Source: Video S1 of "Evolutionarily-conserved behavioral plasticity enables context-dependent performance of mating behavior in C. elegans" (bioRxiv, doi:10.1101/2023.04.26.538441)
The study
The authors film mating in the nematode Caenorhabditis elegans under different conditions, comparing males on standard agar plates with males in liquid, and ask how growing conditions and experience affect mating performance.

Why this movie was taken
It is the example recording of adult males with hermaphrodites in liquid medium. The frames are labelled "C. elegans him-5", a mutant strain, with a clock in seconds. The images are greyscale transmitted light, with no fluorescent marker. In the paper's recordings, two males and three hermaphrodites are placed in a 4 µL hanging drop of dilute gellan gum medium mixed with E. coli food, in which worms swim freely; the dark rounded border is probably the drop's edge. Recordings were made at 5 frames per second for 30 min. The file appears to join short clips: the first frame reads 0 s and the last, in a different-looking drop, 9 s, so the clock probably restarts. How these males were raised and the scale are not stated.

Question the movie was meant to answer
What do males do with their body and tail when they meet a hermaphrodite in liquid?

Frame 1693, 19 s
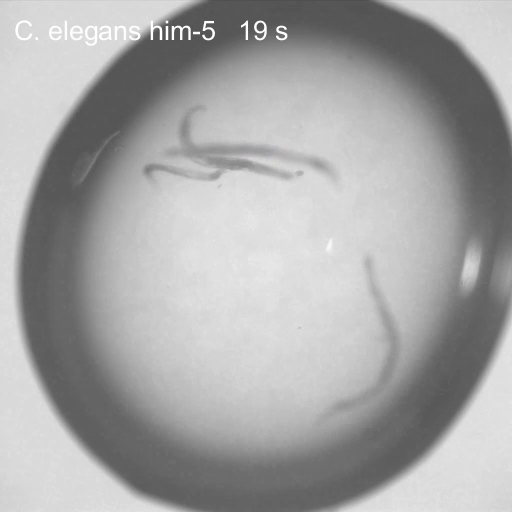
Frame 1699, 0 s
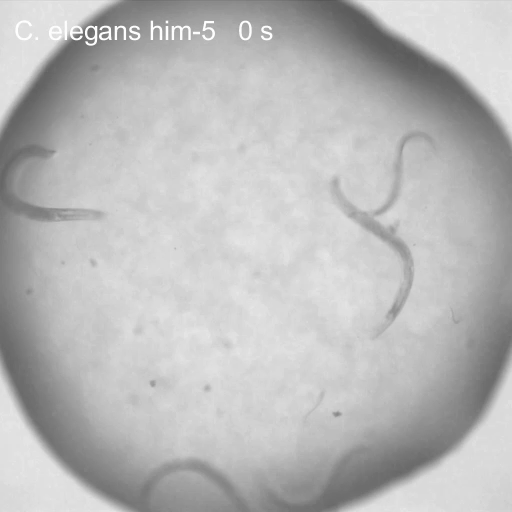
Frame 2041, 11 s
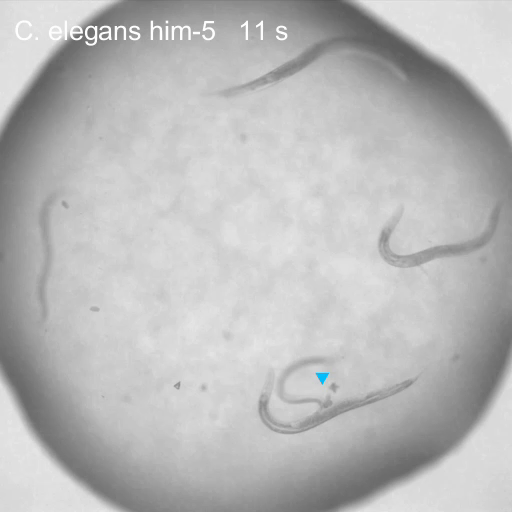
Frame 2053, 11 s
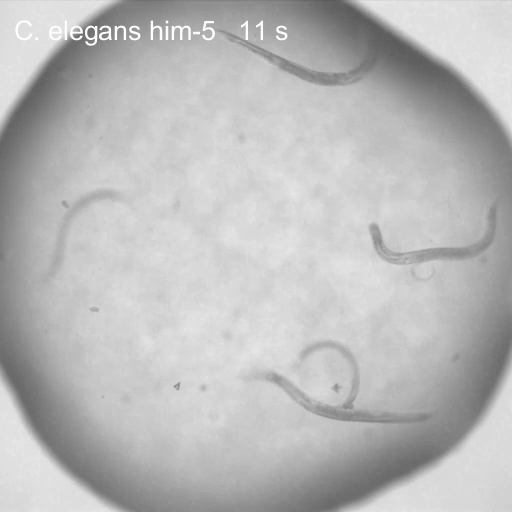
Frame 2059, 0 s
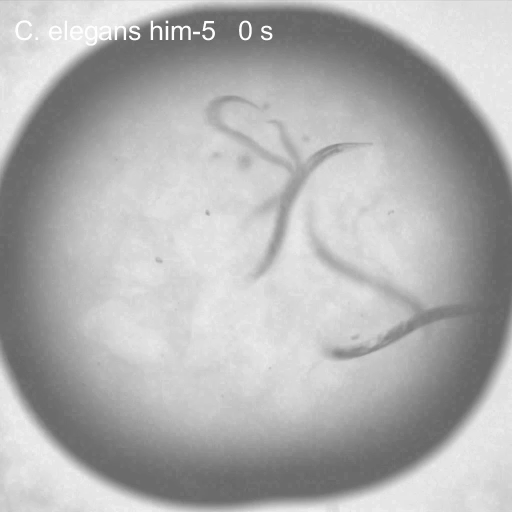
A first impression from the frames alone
The male drops the wrap at the vulval region and holds on by his tail alone while his body swings free. Seen: a ring around her near 2 s gives way to tail placement, and from about 7 s to the clip's end near 12 s the tail stays at the mid-body projection while his body changes from an S to a wide arc. The contact also survives her own bending. Inference: wrapping may serve search and retention, then be switched off at vulva stop, when hook and postcloacal input or inserted spicules provide the anchor. Insertion is not visible.

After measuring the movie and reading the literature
Male unwinds first, then holds by tail
In liquid, this male worm uncoils from the hermaphrodite while his tail slides along her, reaches a bump near her mid-body about two seconds later, and holds on there by his tail for at least five seconds; the paper already describes this unwinding and tail-only grip.

What cannot be tested comes first. The vulva and spicules are not resolved and nothing was ablated, so the trigger of unwinding and the nature of the anchor stay open. One encounter ends at a mid-body projection.

A male that has found a hermaphrodite in liquid has little to push against. He winds round her, and the first reader proposed that he drops the wrap on reaching her vulva because his tail can then anchor him. The tail-only hold is real; the timing does not support the trigger.

The clip runs from 1826 to 2056; 1821 ends the previous one. The male makes a ring round her anterior third (1846-1901) and extends his tail backward along her. The ring is gone by about 1911, and his front half is free by 1921-1926. The tail then passes the projection's level on the opposite side, continues toward her tail, comes round (1936-1951) and settles at the projection at 1956-1961, about 2.3 s after the ring ended. He stays for about 5 s, until the cut, while his body swings. The contact shifts from one side of the projection to the other. One measurement goes against me: when the ring came off, the tail was only about 20-40 px short of mid-body, though on the other side of her, so a cue from near the vulva is not strictly excluded here.

Other winding episodes help. Of nine examined, six show where the tail was when the coil came off. It was on the projection in none of six: near an end in five, and short of mid-body in the target. Three could not be scored. These are author-chosen clips of him-5 males in drops, scored by eye and not blind.

The source paper already describes the behaviour. As the tail slides back the male unwinds; fully unwound, he holds only by his tail, and the cycle repeats until he cups on the vulva or loses her. Figure 1C draws cupping away from the vulva. Figures 2-4 add counts, other species and ray shape, not this step. On solid medium, vulval contact is known to stop scanning and make the male press his tail and thrust his spicules, which fits the dwell.

Insertion cannot be judged: the hold is shorter than the 14 s to sperm initiation on agar, but it is cut by the edit. Adhesion to eggs is not excluded. What remains open is whether vulval contact stops re-winding, and one censored event cannot answer it. I rate the observation partly confirmed, its trigger not supported, and the behaviour already in the source paper.

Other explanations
1) Wrap switched off by vulva stop (first reader): about 0.07. For: tail nearing mid-body level as the ring came off in the target; no re-winding in about 5 s at the projection. Against: 0 of 6 scoreable coil releases with the tail on the projection; in the target the tail then passed that level on the other side without stopping. A tight ring beside a similar projection at 1736-1776 is weak evidence, since that tail is not resolved then.
2) Inserted spicules as anchor: about 0.2. For: contact survives her bending and his swinging. Against or untested: spicules not visible; contact shifts around the projection; on agar sperm initiation takes 14.4 s and transfer 90 s after tonic insertion, longer than the censored 5 s, which does not exclude insertion.
3) Tail merely stuck to eggs or debris: about 0.15. For: the projection is lobed and about egg-sized. Against: the tail slid to it and shifts from side to side. Not excluded.
4) Identity swap between males: under 0.05; the second male is visible apart at 1931 and 1951.
5) Splice or repeated frames inside the clip: under 0.03.

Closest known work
Nearest: the source preprint 10.1101/2023.04.26.538441 (opened): same video, same unwinding during sliding and same tail-only hold. Left as new: only the order of events in this one encounter, and the count of tail position at coil release.
PMC2715377 (opened, passages): on agar, backing, turning and continuing on the other side, sometimes a dorsal tail bend after insertion; same tail-based scanning, no winding as a mating step.
PMC3499252 (opened, passages): vulval contact stops scanning, and the male presses his tail there and thrusts spicules in an arched posture; solid medium.
PMC1564418 (opened, passages): timing of insertion and sperm transfer on agar.
PMC3277298 (opened, passages): Angaria-group males mate coiled round the female.
PMC3618225, PMC9802279, PMC5144981: search results only, not opened.

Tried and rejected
Automatic blob tracking of the projection merged with the hermaphrodite in most frames; contact positions were read by eye on grids instead. Tethering to the fixed speck: rejected, the projection moves relative to it. Splice or repeats inside the clip: rejected. Frame-difference cut detection also fires on moving worms, so low peaks were checked against the clock. Spicule or sperm detection not attempted at this resolution. Searches gave no paper on wrap release at the vulva; they cover titles and abstracts of open papers only.

